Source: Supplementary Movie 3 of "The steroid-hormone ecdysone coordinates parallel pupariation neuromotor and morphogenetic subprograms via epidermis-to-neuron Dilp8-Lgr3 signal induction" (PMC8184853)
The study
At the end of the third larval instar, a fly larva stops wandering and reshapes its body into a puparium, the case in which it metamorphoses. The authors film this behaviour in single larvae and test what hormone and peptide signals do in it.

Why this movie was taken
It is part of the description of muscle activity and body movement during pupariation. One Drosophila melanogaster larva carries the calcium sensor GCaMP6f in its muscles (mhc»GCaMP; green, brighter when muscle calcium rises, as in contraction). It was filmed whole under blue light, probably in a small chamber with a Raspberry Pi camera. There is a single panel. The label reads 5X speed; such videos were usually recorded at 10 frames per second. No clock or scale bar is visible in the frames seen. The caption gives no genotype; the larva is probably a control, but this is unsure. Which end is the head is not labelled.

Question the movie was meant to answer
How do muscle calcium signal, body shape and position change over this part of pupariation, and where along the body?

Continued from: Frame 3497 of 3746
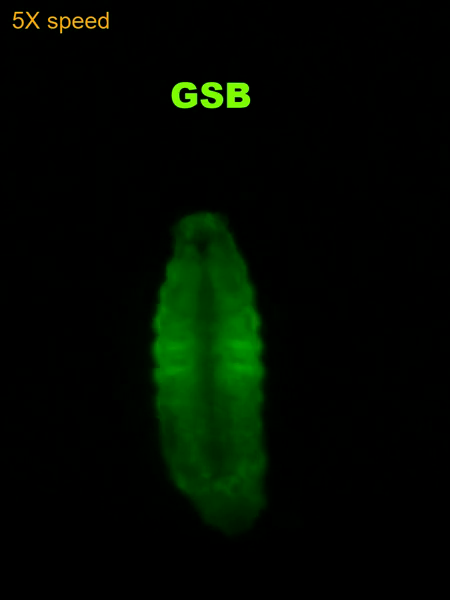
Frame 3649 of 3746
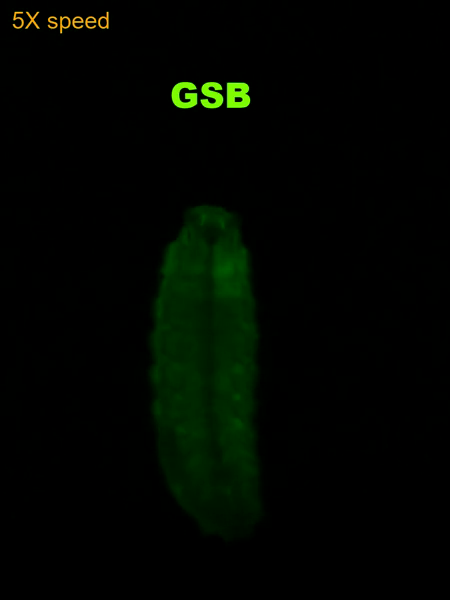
The larva carries on GSB as a series of forward waves, then lets it run down into a weak, one-sided anterior contraction. Paired bands run from the posterior trunk to just behind the head at least four times, the tail drawing in as they start and the head shifting with each one. Before the last two, the posterior activity first steps toward the tail; a star-shaped patch then lights up there and the band turns back toward the head. The trunk is thus kneaded mainly from tail to head, with a short backward stroke. Repeated posterior-to-anterior waves were also described during glue release in other larvae (PMC11059401), where they help to spread glue beneath the body; none is visible here.

The bands weaken with each cycle, a motor programme running down. A moderate rise then spreads along the whole trunk, and one side behind the head brightens more. The head extends and bends toward that side, then straightens, so left and right muscles can be driven separately with a visible effect.

Now trunk calcium is falling and fairly even, and the same side behind the head is still brighter, though the head is straight. The head stays out on a narrow neck and the tail is relaxed. GSB has therefore not fixed a shortened shape.

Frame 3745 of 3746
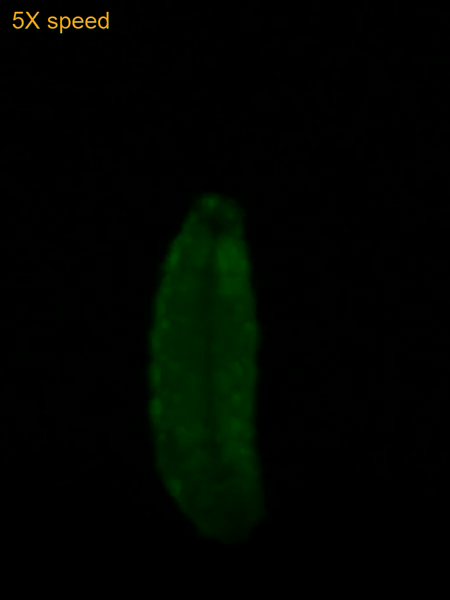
The larva ends the labelled GSB, rests, then drives its trunk muscles again, so at the end of the movie its body is still soft and movable. The label goes early, the one-sided anterior patch fades, and trunk calcium declines. A paired contraction then lights up just behind the head, equal on both sides, and the head draws back slightly, so anterior drive outlasts the label. GCaMP next falls to a very low level along the trunk. The head keeps its flat cap on a narrow neck, so this posture needs little trunk activity. A small bracket-shaped signal persists inside the tip, perhaps from head or mouthpart muscles, or from folded tissue, since it is lost when the head unfolds.

Trunk calcium then rises, faintly at first; the flanks become scalloped, the trunk widens slightly and the head is pushed out as a narrow cone, as fluid pressure would predict. Anterior muscle on the same side as before is somewhat brighter again, with a slight bend toward it.

At rest the body was about 7% longer than just before GSB, and it lengthens further now. GSB therefore undid most of the shortening that had built up; lasting head retraction and the barrel shape are not reached here.

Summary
The larva's segmental muscles squeeze a fluid-filled body, so shape depends on which segments contract and when. Times are frame numbers; at the usual 10 recorded frames per second, 100 frames is about 10 s, but this is unconfirmed. Five brief whole-trunk bouts ("pre-GSB short", about 15, 127, 365, 652, 974) alternated with rest, head bending and complete tail-to-head waves (near 380, 465, 855, 1145, 1240). Five "pre-GSB long" bouts followed (starting about 1373, 1695, 2199, 2521, 2752), the trunk staying active for about 35, 50, and then 70–77 frames. Trunk muscles were recruited first, then anterior strips probably acting as head retractors, and the head sank. Forward waves continued between the first four long bouts (near 1620, 1960, 2105, 2450) and then stopped. Two weaker unlabelled bouts followed (about 3010, 3145). GSB (3333–3654) ran in stages: anterior contractions including a backward wave, a strong posterior-half contraction (3455–3490), then repeated forward waves that weakened. The trunk reactivated at the end.

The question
The movie answers this largely. In whole-trunk bouts GCaMP rises, the trunk widens by about a tenth and the tail draws in. Trunk drive alone extends the head; once anterior strips join, the head retracts, leaving the body about a tenth to a seventh shorter (1409, 1777, 2313, 2825). Each retraction reversed, but not fully. The quiet body was shorter after each long bout and shortest just before GSB, about 8% shorter than after the first, and the head re-extended less each time from the third bout. GSB undid most of this: the resting body was about 7% longer afterwards. Activity spans the whole trunk in the bouts, is anterior at GSB onset (3353), then posterior, then travels forward. Position hardly changes: waves pass without crawling. Some GSB directions are too fast to read, glue is not visible, and the fixed barrel shape lies outside this movie. One unlabelled larva cannot show what is typical.

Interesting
Full forward waves pass without moving the larva, and they vanish before GSB, then return in its second half (3500–3620). This could be one locomotor circuit, first shut out by the synchronous programme and then reused to spread glue; elsewhere most glue is released and spread during 30–60 s of peristalsis (PMC11059401). The waves are clear, the shared circuit a guess. Silencing neurons needed only for forward waves during GSB, while imaging labelled glue, would test it.

A star-shaped patch near the tail dims with the trunk and then re-brightens on its own after the second to fifth long bouts (1765, 2297, 2605, 2836), but not after the two unlabelled ones. Slow calcium clearance does not explain a second rise, so terminal muscles probably have a separate, late drive. I am fairly sure of the event, unsure of the muscles. Imaging identified terminal muscles and their motor neurons at higher magnification would settle it.

The head often stays sunken when muscle calcium is very low (1777, 2625), and it once dropped suddenly as a one-sided anterior strip lit (722). Retractors may set the posture and folded cuticle or low fluid pressure hold it. One-sided strips occur on either side (3193, 3221, 3634), so a lasting left-right bias is unlikely. Silencing motor neurons just after retraction, while measuring internal pressure, would test what holds the head.

